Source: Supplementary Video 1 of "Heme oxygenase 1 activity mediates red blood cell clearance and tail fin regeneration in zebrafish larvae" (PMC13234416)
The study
The authors cut the tail fin of anaesthetised zebrafish larvae at 72 hours post fertilization, follow immune cells and red blood cells at the injury, and test what the heme-degrading enzyme heme oxygenase 1 (gene hmox1a) does in the response to injury.

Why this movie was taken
To follow a new hmox1a reporter in living tissue after injury. The larva is Tg(mpeg1:Dendra2; -2.1hmox1a:mCherryCAAX), with no drug treatment described. Dendra2 (green) labels macrophages; membrane-targeted mCherry (red) is driven by the hmox1a promoter, so overlap looks yellow to orange. The fluorescent protein can outlast transcription of the gene. Single panel, live time-lapse on a widefield microscope, one image every 5 min from 30 min to 10 h after amputation; printed clock is hh:mm; playback 8 frames/s. The white dashed line at the right marks the amputation. Cyan and magenta arrowheads, added by the authors, each mark one macrophage tracked over time. Some frames are repeated. Scale bar 100 µm.

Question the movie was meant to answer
How do macrophages behave after amputation, and is the hmox1a reporter on or off in individual macrophages over time and by location?

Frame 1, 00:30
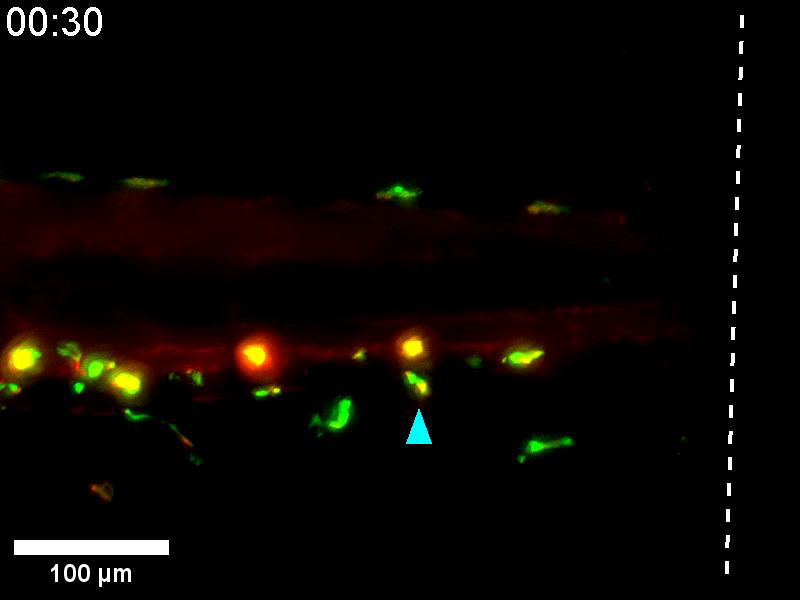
Macrophages in the cut tail of this larva are the cells that clear debris and spilled red blood cells. In general, a macrophage that engulfs red cells must dispose of their heme, and heme oxygenase 1 splits it into biliverdin, carbon monoxide and iron. Heme and oxidative stress typically induce the gene. The Dendra2 and hmox1a:mCherry pair therefore asks which macrophages run this program, when, and whether it changes as they travel to the wound.

At 30 min, recruitment has barely begun: no clearly labelled macrophage sits at the cut, and the nearest are roughly 100 µm away. Most lie along the ventral tail, probably in and around the caudal hematopoietic tissue and vein, with a few along the dorsal edge and in the ventral fin fold.

The macrophages are already heterogeneous. Several rounded ventral cells carry strong mCherry, while elongated fin-fold cells are mostly Dendra2 only. The tracked cell, about 200 µm from the cut, shows both signals. Because mCherry needs time to be made and mature, much of this signal probably predates the injury, perhaps reflecting routine red-cell clearance, though photoconverted Dendra2 could also add to the red channel. Faint mCherry-channel signal in the trunk may be weak promoter activity or autofluorescence.

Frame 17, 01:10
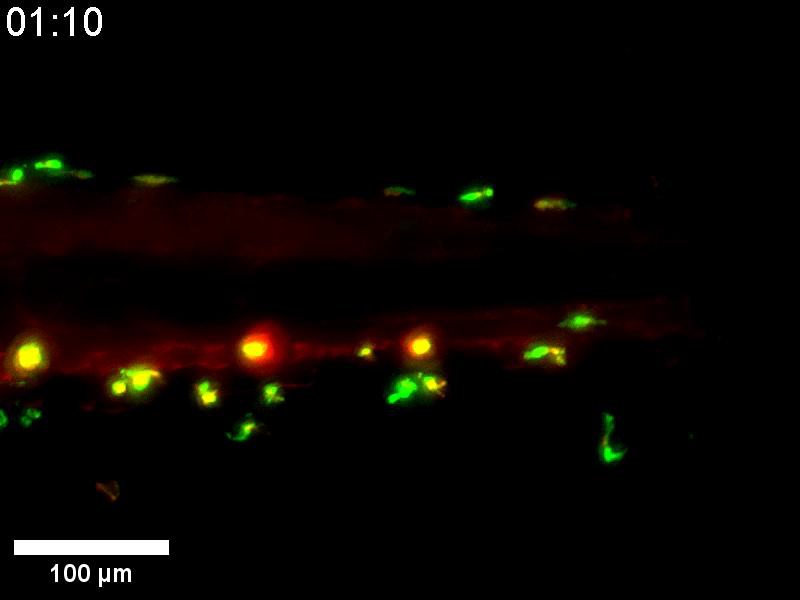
Macrophage recruitment is under way but uneven: some cells crawl toward the cut while others hold their place. The leading ventral fin-fold macrophage rounds up, dips ventrally, then climbs and re-elongates, gaining about 35 µm to lie roughly 70 µm from the cut. A second moves little at first, then covers about 35 µm in 15 min to settle beside the tracked cell. Dorsally, a Dendra2-bright cell pulls away from a dim, stationary neighbour it had overlapped. Another appears near the ventral trunk tip, probably separating from an adjacent cell. This stop-and-go crawling fits guidance by wound signals, though those are not visible here.

The clearest travellers show little mCherry, so early migration does not require strong reporter signal. The tracked cell keeps its mCherry and extends processes toward the wound, but shifts only about 10 µm.

The bright round ventral objects have not moved, so my earlier reading of them as mCherry-rich macrophages is uncertain; they could be sessile macrophages or autofluorescent pigment cells.

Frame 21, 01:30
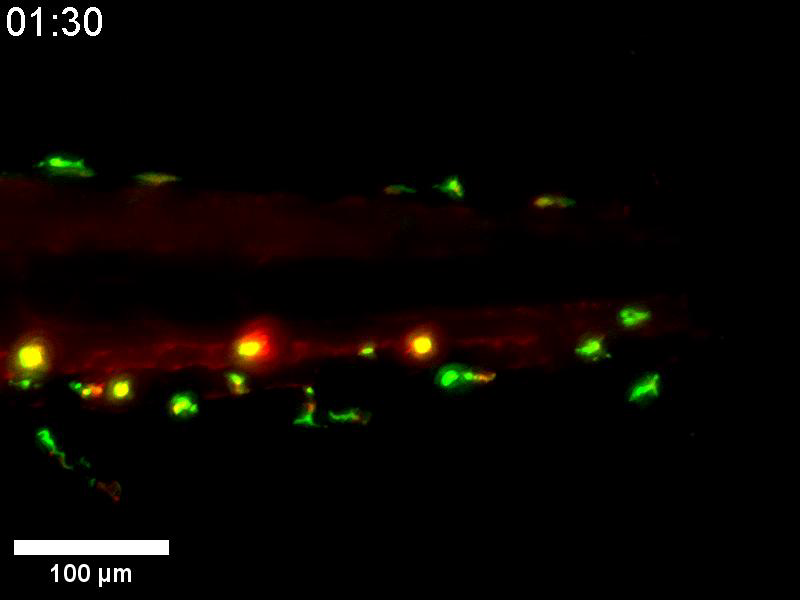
Recruitment has become more coordinated, with most ventral macrophages now crawling at roughly 1.5–2.5 µm/min. The leading fin-fold cell covers about 40 µm, but mostly by climbing dorsally toward the trunk stump; it gains only about 23 µm toward the cut, cycling through branched, compact and elongated shapes as it repeatedly extends and retracts protrusions. Two macrophages just dorsal to it gain about 30 µm each, and two farther back cover 40–50 µm, so the guidance cue probably already reaches well over 200 µm from the cut.

The tracked cell has now joined them. It and its Dendra2-bright neighbour advance about 30 µm together, and its mCherry-rich process points toward the wound. High reporter signal therefore does not prevent migration, although the front three cells still show little mCherry. Sequential channel capture could exaggerate this front-rear separation.

Dorsal macrophages respond differently: the Dendra2-bright one thins, re-forms and ends about 15 µm farther from the cut, while its dim neighbours stay put. The round ventral objects also remain fixed, leaving their identity unresolved.

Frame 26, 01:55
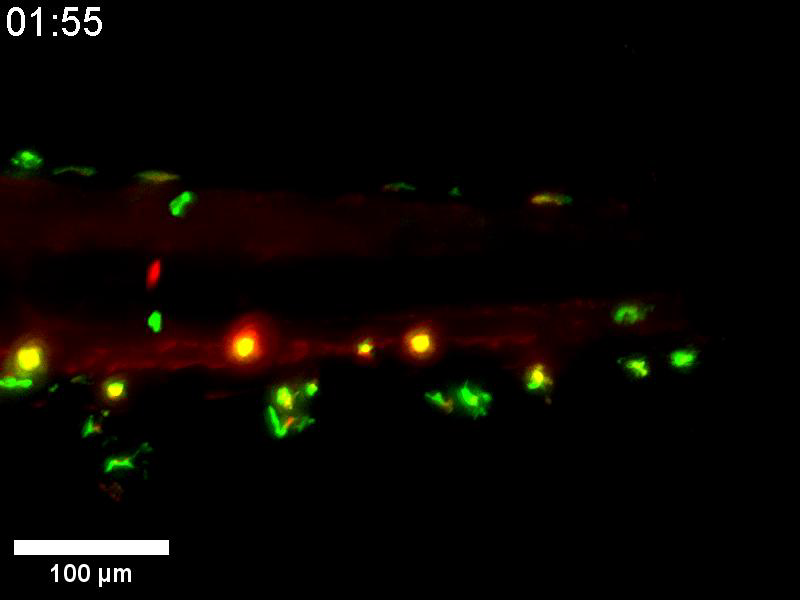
Macrophages keep converging on the cut, and the front has probably reached the wound edge. The leading fin-fold cell appears to veer dorsally beside its neighbour, is lost among overlapping cells, and then a macrophage appears at the trunk's cut end. The second advances about 30 µm, while the dorsal one holds its place.

The tracked cell leaves its Dendra2-bright neighbour and crawls about 35 µm, at 1.5 µm/min, still carrying mCherry. Cells behind move faster: two cover about 60 µm each, one joining that neighbour and the other forming a ventral cluster around slower cells. One of these fast cells carries mCherry, so reporter-positive macrophages now clearly join recruitment.

Dorsal macrophages still make no advance; the one that brightens and dims is probably shifting in depth.

Three compact bodies, two Dendra2-bright and one mCherry-bright, appear suddenly along an intersegmental line, perhaps as circulating cells. Seen once, with channels possibly captured sequentially, the mCherry-only body cannot be called a separate reporter-positive cell.

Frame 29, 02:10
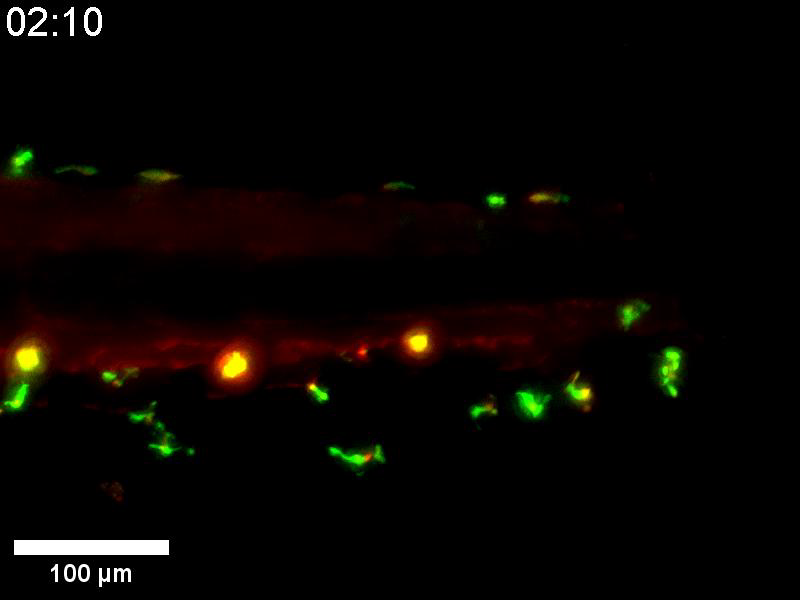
Macrophage recruitment now draws on both sides of the tail. The front two fin-fold macrophages meet and form a joined patch near the wound edge, where they advance little further. Behind them, the tracked cell gains about 27 µm and keeps its mCherry, while its Dendra2-bright neighbour covers about 40 µm and closes the gap.

The ventral cluster breaks up: one elongated, mCherry-carrying macrophage sprints about 55 µm, near 4 µm/min, while its companion shifts only about 20 µm. Reporter-positive cells can therefore be among the fastest. The mCherry is concentrated in a patch rather than spread evenly, probably in internal membranes, although channel delay could offset it.

Dorsally, the previously stalled Dendra2-bright cell advances about 25 µm, mostly in the last 5 min; its dim neighbours stay put.

The round ventral objects are not all fixed, as I had said: one shifts about 13 µm and becomes irregular, favouring a living macrophage over a pigment cell. The intersegmental bodies vanish within 5 min, supporting circulating cells.

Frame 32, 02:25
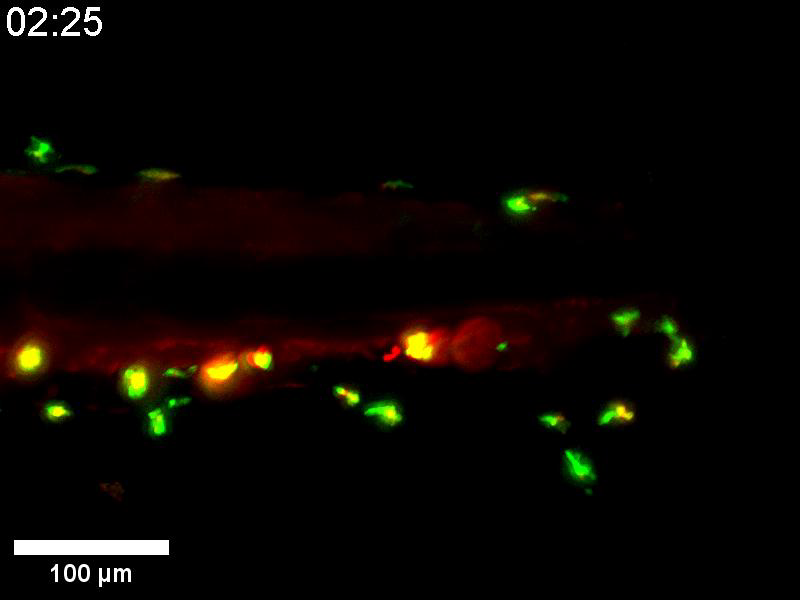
The wound now holds its first macrophages while others arrive by diverging paths. The front cells stay within roughly 20 µm of their earlier position, but their patch redistributes into a chain reaching dorsally toward the trunk stump, so they have probably switched from travelling to exploring. One shows a small mCherry spot, too faint to call induction.

The tracked cell advances about 28 µm, still mCherry-positive. Its Dendra2-bright neighbour passes ventrally behind it, covering about 50 µm into the fin fold, and the next cell gains about 45 µm. The earlier sprinter instead turns dorsally, so fast crawling is not always aimed at the cut. Dorsally, the Dendra2-bright cell advances 15 µm and meets its stationary neighbour.

Along the ventral vessel region, several bodies appear within 5–10 min, including mCherry-channel patches and a pale disc about 30 µm wide. Such sudden arrival favours moving blood-borne cells over new hmox1a expression; the disc may be one out of focus.

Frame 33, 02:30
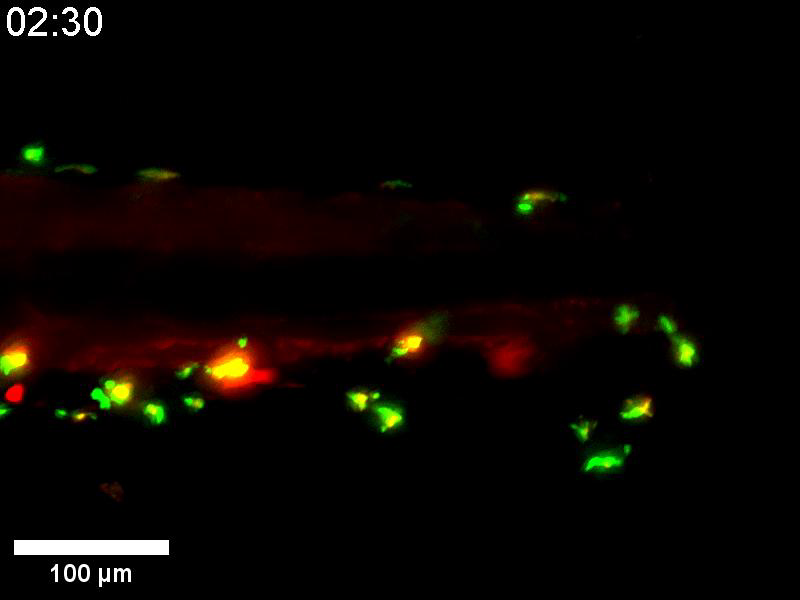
Recruitment continues through the fin fold while macrophages already at the wound hold position: the three near the trunk stump barely move, consistent with local exploration. Behind them, the tracked cell advances about 11 µm and stays mCherry-positive. Its two Dendra2-bright companions gain roughly 16–19 µm, and the ventral one stretches from compact to elongated. A pair farther back shifts 10 µm or less. Dorsally, the Dendra2-bright macrophage shrinks to a small spot beside its unmoved neighbour, either contracting or leaving focus.

Two of the round, mCherry-rich ventral bodies shift about 10–12 µm and look less round, which further supports living macrophages over pigment cells, although overlap with passing cells could mimic this.

Along the ventral vessel, mCherry patches and Dendra2 bodies again appear or vanish within 5 min, too abruptly for new expression. However, a smaller, brighter patch now lies about 20 µm from the pale disc's position; if it is the same cell, it is lodged or crawling, not freely circulating.

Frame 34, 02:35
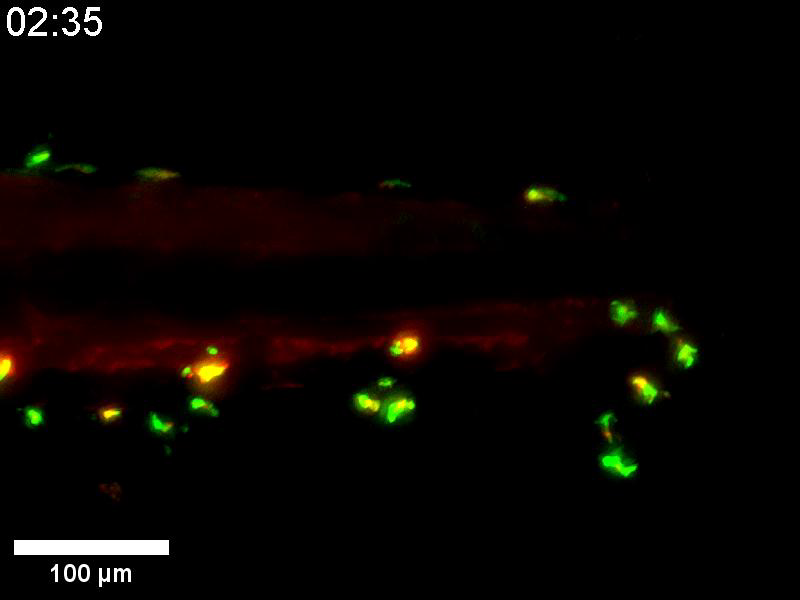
Fin-fold macrophages keep feeding the wound while those already there hold position. The three near the trunk stump change shape but move only a few micrometres. The tracked cell travels about 14 µm, now mostly dorsally toward this group, and keeps its mCherry. Behind it, one Dendra2-bright companion gains about 15 µm and stretches out, while the ventral one gains about 8 µm. The pair farther back barely advances. Dorsally, the Dendra2 spot is no longer separate from its neighbour, probably through overlap.

Along the ventral vessel, the mCherry patches and a round dual-signal body with its Dendra2 lobes vanish within 5 min. Reporter shutdown cannot be this fast, so the bodies have probably moved or left focus; a small dual-signal cell about 16 µm away could be one of them. Losing the patch near the stump weakens my lodged-cell reading. A large mCherry-rich body also shifts about 13 µm trunkward as its adjacent patch disappears, so overlap may explain some of the shifts I credited to crawling.

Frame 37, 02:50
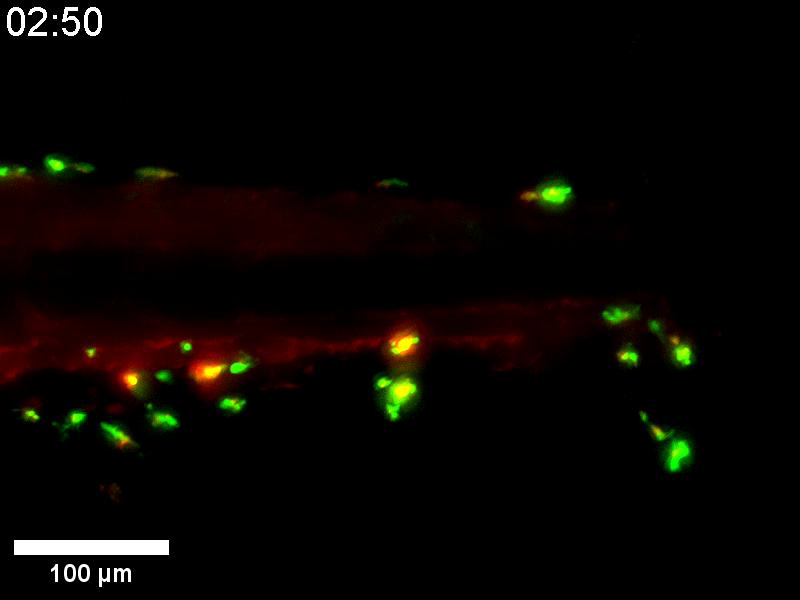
Recruitment reaches the wound margin along a broader ventral front, as arriving macrophages change from travelling to holding position. The tracked cell moves about 23 µm, now dorsally and slightly away from the cut, then slows beside the stump group. It keeps some mCherry, but its smaller, dimmer patch more likely reflects rounding or focus than hmox1a shutdown. Its two ventral companions cover about 30–40 µm, nearly all in the first 10 min, then stop almost level with the front cells. That braking probably marks a shift to local exploration. A small mCherry spot shows again beside one front macrophage, still too weak to call induction.

Dorsally, the Dendra2-bright cell re-emerges, rounded, beside its neighbour, supporting overlap rather than loss. The trailing pair condenses and shifts dorsally instead of advancing.

The supply continues: another macrophage enters the fin fold from the trunk side and one behind the front gains about 27 µm, though others wander. An mCherry-rich body appears by the ventral vessel within 5 min, too abruptly for new expression; it was probably carried there or came into focus.

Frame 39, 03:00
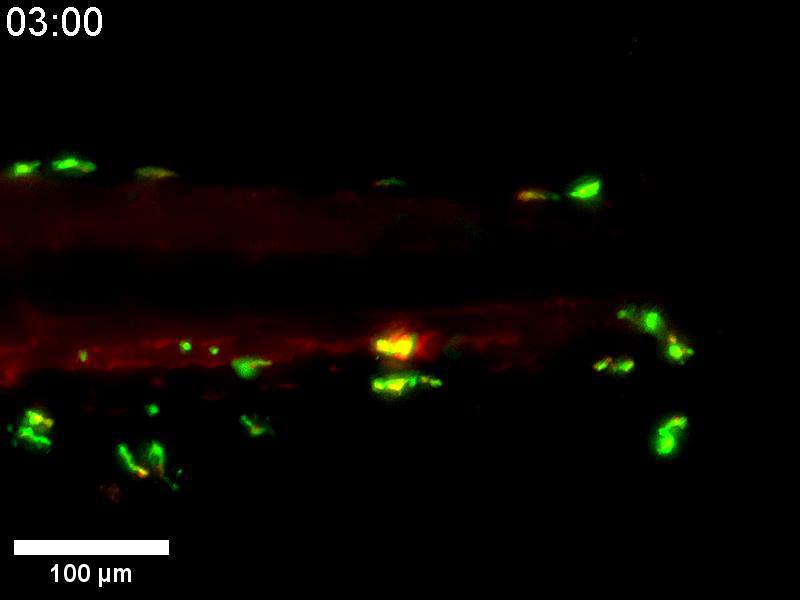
Macrophages at the wound have shifted from arriving to working locally, while a second wave behind them moves more slowly and less directly. The three near the trunk stump draw into a closer chain and advance little. The tracked cell, if I follow it correctly, stretches out and drifts about 10 µm back from the cut, keeping a little mCherry. Its two ventral companions overlap into one body within 5 min, which shows contact at most, not fusion.

The dorsal side now contributes: the Dendra2-bright macrophage advances about 20 µm, leaving its neighbour, which extends a process after it. In the trailing pair, a compact cell stretches a process about 25 µm toward the wound, probably resuming migration. Farther back, one macrophage gains about 20 µm, but two shift ventrally and another pair converges, so guidance there looks weak.

Two mCherry-rich ventral bodies vanish in turn within 10 min. Movement or focus loss, not promoter shutdown, explains this, so these bodies cannot be scored as reporter switching.

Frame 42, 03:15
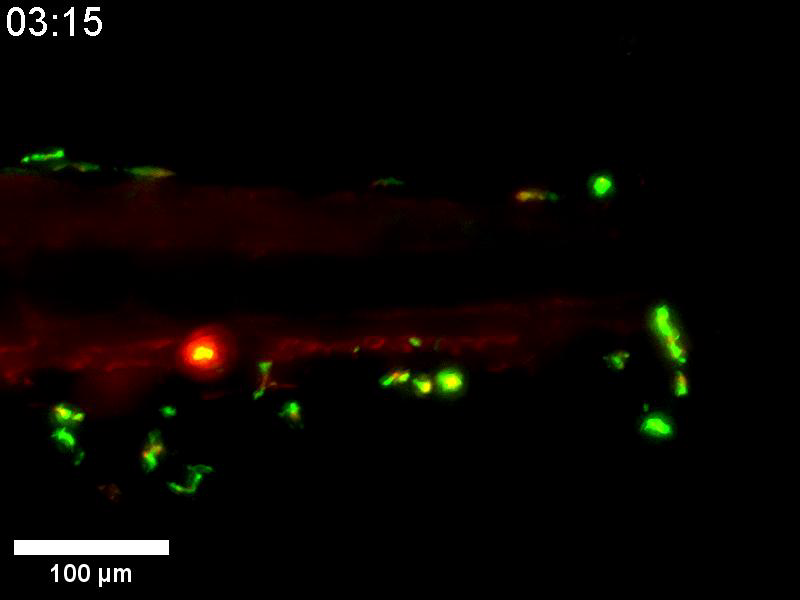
Macrophages at the wound keep patrolling locally while the second wave picks up again. The overlapped ventral companions separate, confirming overlap rather than fusion: the small, mCherry-carrying one moves dorsally toward the stump group, and the Dendra2-bright one ends nearer the trunk. The stump cells close into a nearly continuous chain, which could be contact or just overlap. The tracked cell appears to advance about 15 µm, then drops back to near its starting point as a dim, branched cell. Its mCherry and Dendra2 fall together within 5 min, so focus or shape change is likelier than reporter shutdown.

The trailing group resolves into three dual-signal bodies, the foremost now where the process had pointed, so reporter-positive cells have resumed migration. Several fin-fold macrophages farther back gain roughly 20–25 µm toward the cut, so I understated guidance there. The dorsal macrophage advances, then rounds up and stalls.

A large mCherry-rich body appears in the ventral vessel region within 5 min, covering two previously stationary Dendra2 spots. Arrival or refocusing explains this better than induction.

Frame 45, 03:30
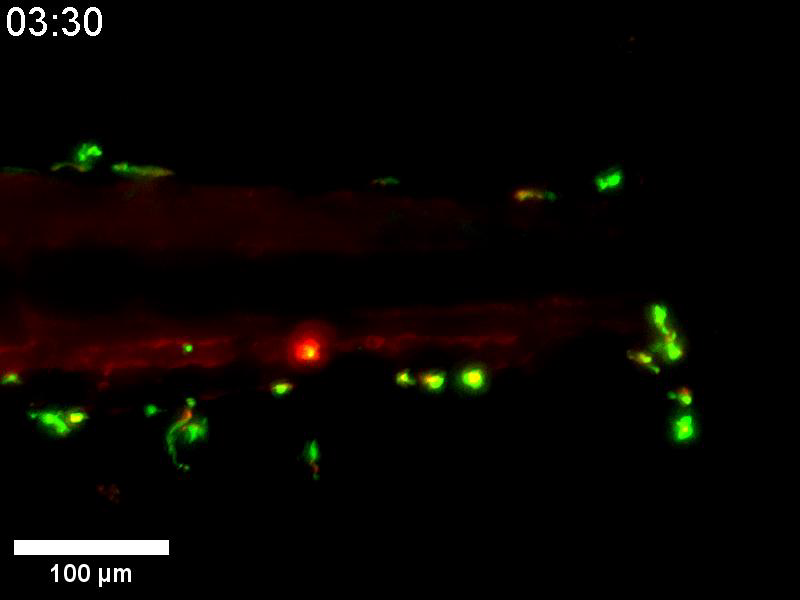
Recruited macrophages are tightening around the wound while others resume their approach, so arrival and local exploration now overlap. The tracked cell, if correctly followed, reverses its earlier drift and regains about 16 µm toward the stump group, again showing mCherry with its Dendra2; this supports my view that the dimming was focus or shape, not promoter shutdown. The ventral Dendra2-bright macrophage also advances about 17 µm.

Behind them, the leading dual-signal cell gains about 14 µm. One branched macrophage beside the vessel compacts and looks more strongly dual-labelled, probably because the same protein occupies less area. Guidance farther back is mixed: one macrophage moves mostly ventrally, and two others tangle together. Dorsally, the front cell holds position, while a trunk-side macrophage travels about 29 µm past a stationary neighbour.

The large mCherry-rich vessel body shifts back and forth, then disappears, uncovering a Dendra2 spot. A second such body appears and stays nearly in place for 5–10 min, so it may be temporarily lodged. Neither demonstrates promoter switching.

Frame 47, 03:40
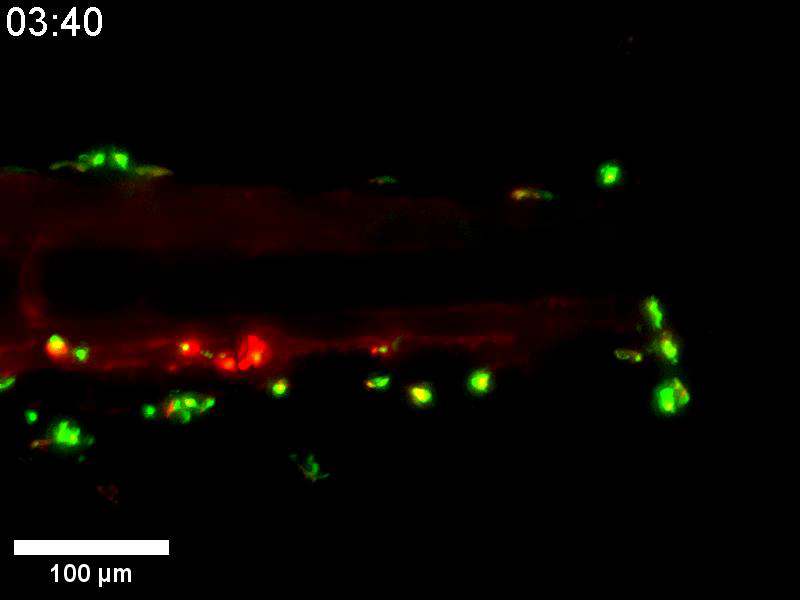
Macrophages at the wound are gathering dorsally rather than advancing as a wave. The ventral Dendra2-bright cell moves about 23 µm dorsally along the margin and overlaps its mCherry-carrying companion, while the stump cells hold position. The tracked cell, if correctly followed, drifts about 11 µm trunkward and dims in both signals, which again makes shape or focus likelier than hmox1a shutdown.

Behind them, the dual-signal trio splits: its leader gains only about 5 µm, whereas the other two retreat roughly 12 and 17 µm. The resumed migration I described was therefore brief, and the cue there is probably weak or contested. The branched macrophage near the vessel retracts its long process and compacts dorsally.

Along the ventral vessel, mCherry-rich bodies arrive, break into irregular clusters and shift within 5 min; one near the trio appears and is gone by the next image. Moving or transiently lodged blood-borne cells remain likeliest. One now covers a stationary Dendra2 spot, possibly macrophage contact, but overlap alone would look the same, so uptake or induction cannot be claimed.

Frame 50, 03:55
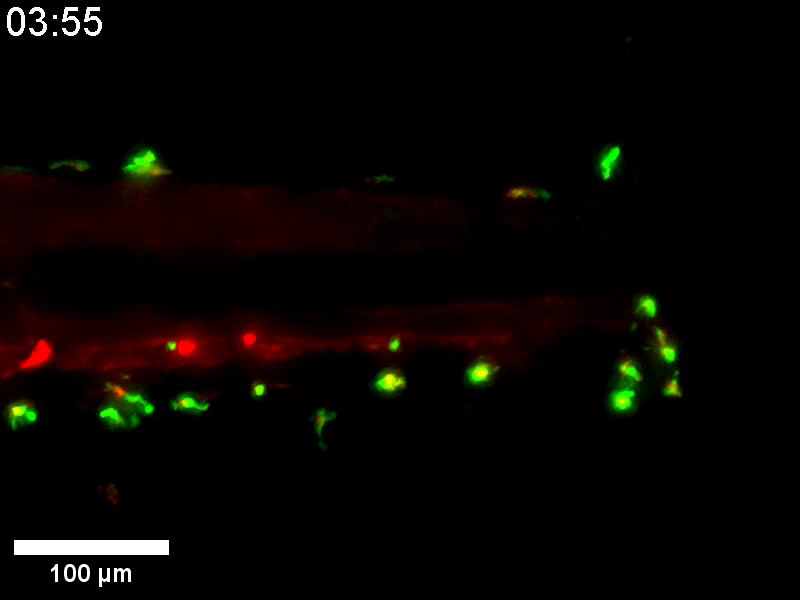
Macrophages at the wound are now spreading back out, so residence there is dynamic. The ventral Dendra2-bright cell leaves its small mCherry-carrying companion at the margin and crawls about 28 µm trunkward, nearly 2 µm/min. The tracked cell, if correctly followed, shifts about 9 µm ventrally to lie beside it and brightens in both signals, again favouring shape or focus over promoter switching.

A macrophage beside the vessel makes the same point: it rounds, branches and rounds again within 15 min, and both signals fade when it spreads and recover when it compacts. In the trio, the leader holds while the rear two overlap. Farther back, movements conflict: one branched macrophage climbs about 27 µm toward the vessel, others converge and reverse. Dorsally, a trunk-side cell advances about 20 µm.

In the vessel region, the irregular mCherry clusters vanish within 5 min, but two compact bodies stay put, probably lodged or sessile. One now lies beside a Dendra2 spot that had overlapped it, favouring overlap or contact over uptake.

